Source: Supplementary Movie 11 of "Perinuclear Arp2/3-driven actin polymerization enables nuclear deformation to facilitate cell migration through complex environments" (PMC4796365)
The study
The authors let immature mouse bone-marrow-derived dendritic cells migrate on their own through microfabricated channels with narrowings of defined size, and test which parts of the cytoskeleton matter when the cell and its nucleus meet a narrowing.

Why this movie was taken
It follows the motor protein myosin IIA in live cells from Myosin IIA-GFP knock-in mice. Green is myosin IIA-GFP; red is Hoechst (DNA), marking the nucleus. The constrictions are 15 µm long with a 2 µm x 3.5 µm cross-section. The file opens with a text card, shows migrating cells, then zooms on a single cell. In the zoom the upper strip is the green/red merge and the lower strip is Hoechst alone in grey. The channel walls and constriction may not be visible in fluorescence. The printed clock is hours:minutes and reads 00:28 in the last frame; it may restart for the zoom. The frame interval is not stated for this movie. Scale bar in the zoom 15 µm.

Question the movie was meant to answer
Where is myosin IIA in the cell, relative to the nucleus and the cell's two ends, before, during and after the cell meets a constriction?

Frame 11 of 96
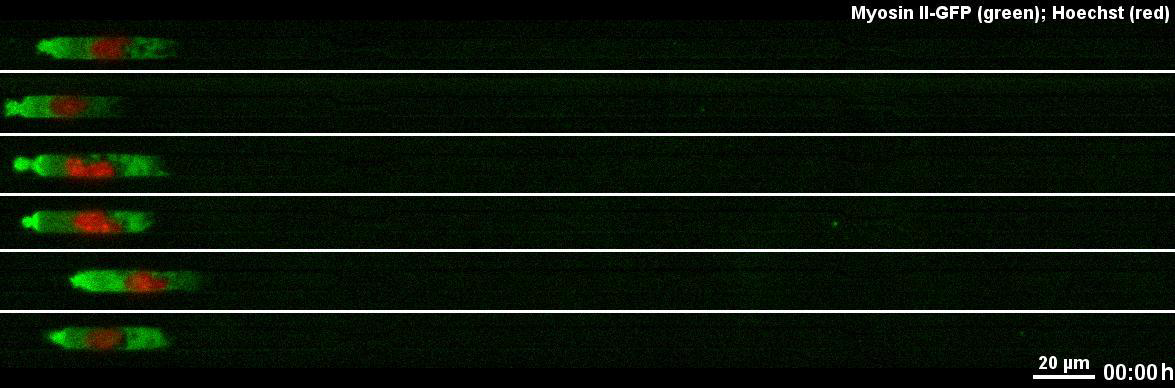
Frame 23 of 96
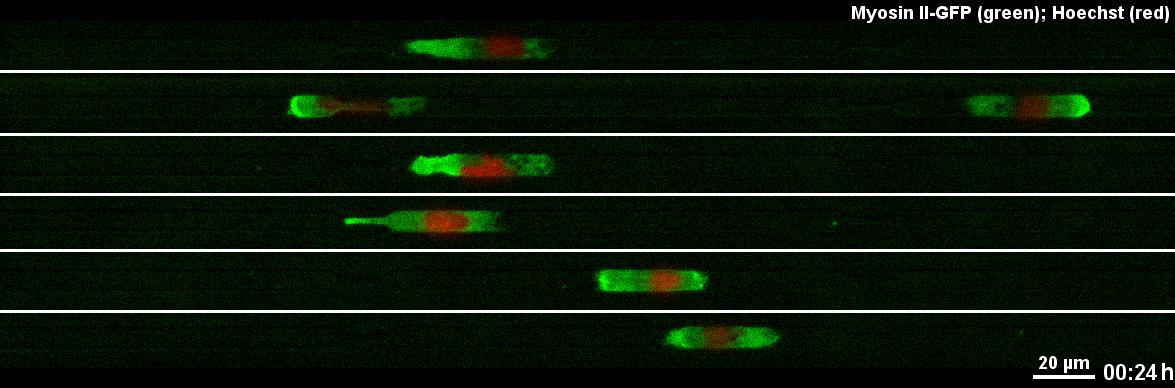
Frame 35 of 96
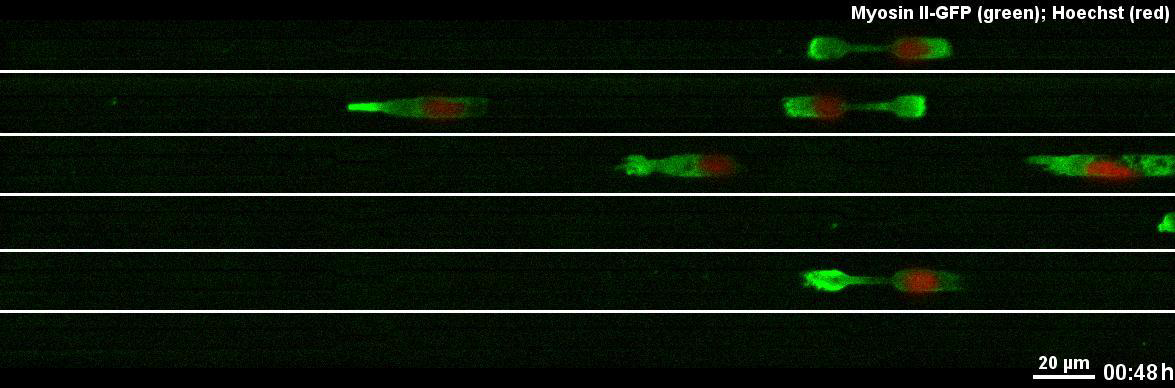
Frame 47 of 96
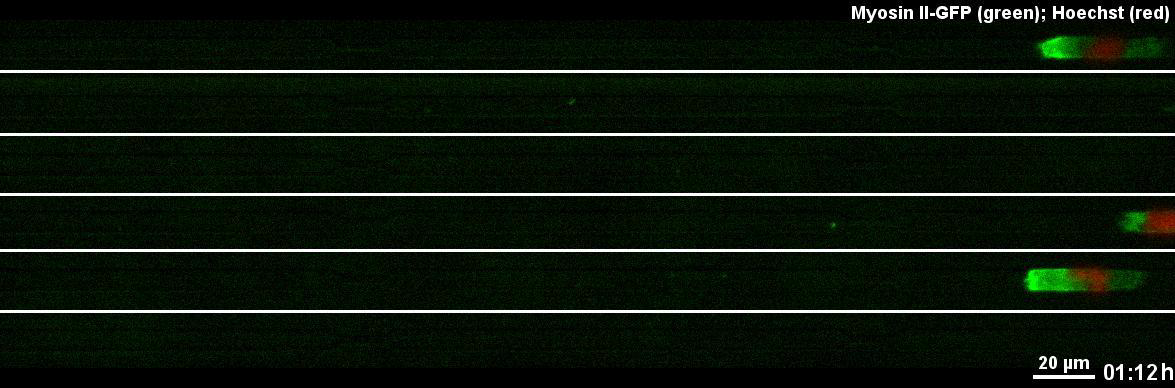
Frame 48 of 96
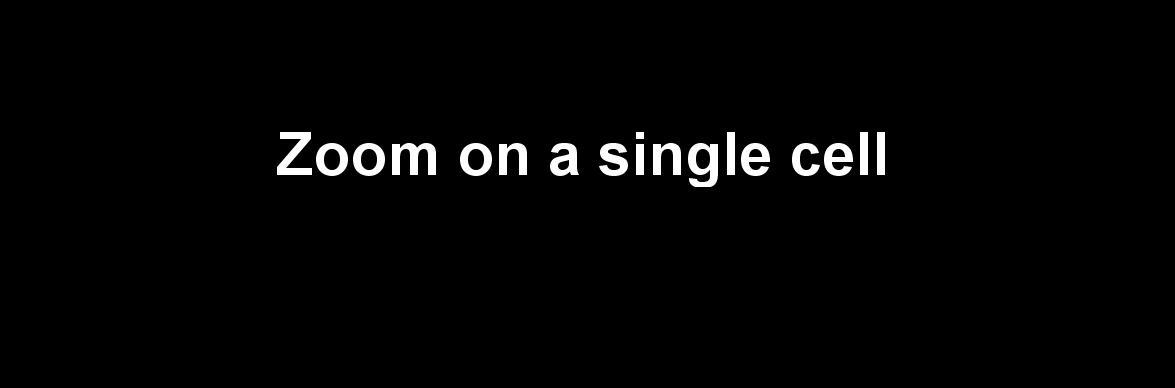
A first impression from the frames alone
Myosin IIA builds up at the leading end before a cell turns back, even though its nucleus had already crossed. In the frames, the end beyond the constriction brightens between about 00:40 and 00:48 while the cell hardly moves. Both ends are then marked, and the nucleus goes back through the same gap at 00:52 to 00:56. Nuclear passage is therefore not a point of no return, and the motor redistributes before direction changes. Inference: polarity is decided by competition between two contractile ends. It could equally be a consequence of an upstream signal or of crowding as the front shortens.

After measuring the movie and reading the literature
Immune cell re-crosses a gap and turns back
One dendritic cell whose nucleus had already squeezed through a 2 µm gap went back through it; the motor myosin IIA became concentrated in its shortening front as it stalled, but the amount there did not grow, and two other passages with as much myosin concentration at the front carried on forwards.

Two results count against the first reader's causal claim. Total myosin in the leading end did not rise, which was its stated refutation, and 2 of 13 forward passages in the same movie had equal or greater front concentration yet did not turn.

The event itself is real. One dendritic cell in lane 2 moves left into the second constriction. Its nucleus crosses by about 00:44, the cell stalls, and the nucleus returns through the same gap by 00:56. This is 1 reversal after full crossing in this movie. A CK666-treated cell in another movie also brings its nucleus back, while pressed against a neighbour.

The brightening is concentration, not gain. The brightest part of the leading chamber rises from 95 to 147 between frames 31 and 37, but its total stays near 700-830 and its share of the cell falls from 0.46 to 0.37. Outside the nucleus, area more than halves. Whole-cell signal is flat, so bleaching does not explain it. The signal does also rearrange into edge bands, so compaction may not be everything.

Nor does the order favour myosin as cause. The leading edge starts to retract as the peak starts to rise, and the old rear is still brighter when it begins to advance; the order flips at 00:54, with the nucleus already in the gap. Against my reading, 11 of 13 forward passages had lower front concentration than the reverser. Most were brief, and of the three long enough to compare, two matched it and one did not. The data fit front concentration as a mark of stalling, but an association with turning cannot be excluded from one case.

The old rear of the reverser refills before the nucleus re-enters (825 to 882), and none of 8 forward passages regrows more than about 3%. This may simply be the turn itself. Flow in the shared channel is a weak rival: a debris speck follows the cell's rear (r = 0.86), but detrended and without two large steps r is 0.02.

The paper's Fig 4h,i and Supplementary Fig 10A show forward-passing cells with myosin at the rear; I found no mention of this event. Chabaud et al. 2015 already reported front myosin enrichment with front shortening and slowing in the same cell type. What is left as new is one example at a constriction, after nuclear passage, ending in reversal. Cause and mechanism are untested.

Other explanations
1. Front myosin drives the reversal (about 20%). For: peak rises several frames before the nucleus goes back; 11 of 13 forward passages have lower front concentration. Against: total flat, edge retraction starts together with the peak, old rear still brighter when it starts to advance, 2 of 13 forward counterexamples.

2. Pure geometric compaction without local rearrangement (a variant of the best explanation, not a separate probability). For: total flat or falling as area halves. Against: f34-38 signal reorganises into edge bands and a crescent.

3. Flow or pressure in the shared channel (about 10%). For: lane 2 has two opposed cells, and a debris speck drifts left in f27-33, nearly stops and moves right from f38; steps against cell B's rear edge r = 0.86, n = 13. Against: r = 0.64 without the last two steps, 0.57 detrended, 0.46 on first differences, and 0.02 detrended without the last two, so the match is a shared trend plus two large steps. Cell A moved about 200 px in f33-38 while the speck stayed.

4. Direct contact with cell A (under 3%): its front is about 200 px (67 µm) away in f37.

5. Bleaching, saturation or display artefact (under 3%): excluded by flat whole-cell total.

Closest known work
Nearest: PMC4491822 (opened by passages), Chabaud et al. 2015, immature DCs from myosin IIA-GFP knock-in mice in microchannels. Same: transient front enrichment of myosin IIA, front shortening, slowing; order enrichment (-10 min), contraction (-8), speed fall (-7). Left as new: one case at a constriction, after nuclear crossing, ending in reversal. Chabaud measured mean intensity and speed; no constriction or reversal appears in the passages read.

PMC8595366 (opened by passages): optogenetic reversal of HL60 cells in channels; direction flips before Cdc42 polarity, and myosin relocalisation lags Cdc42. Differs: other cell, induced, no constriction.

PMC11495937 (opened by passages): fluid force reverses tightly confined HT-1080 cells, with downstream myosin IIA and RhoA activation there enhancing reversal. Differs: tumour cells, imposed flow.

PMC6474329 (opened by passages): myosin II in mature DCs under confinement; nothing found on reversal.

PMC4796365: source, opened.

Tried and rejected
Automatic re-track of the debris speck jumped onto cell A and was discarded; a check positions, partly checked by eye, were used. Flow coupling: weakened by detrending (r 0.02 without the last two steps). Tight-piston flow: debris in lanes 1 and 5 appears to stay behind as cells leave (by eye). Contact, bleaching and saturation rejected. Cell A at the second gap gave no usable post-crossing frame. Not possible: myosin test in the LifeAct and phase movies, lag statistics on one reversal, causal perturbation.

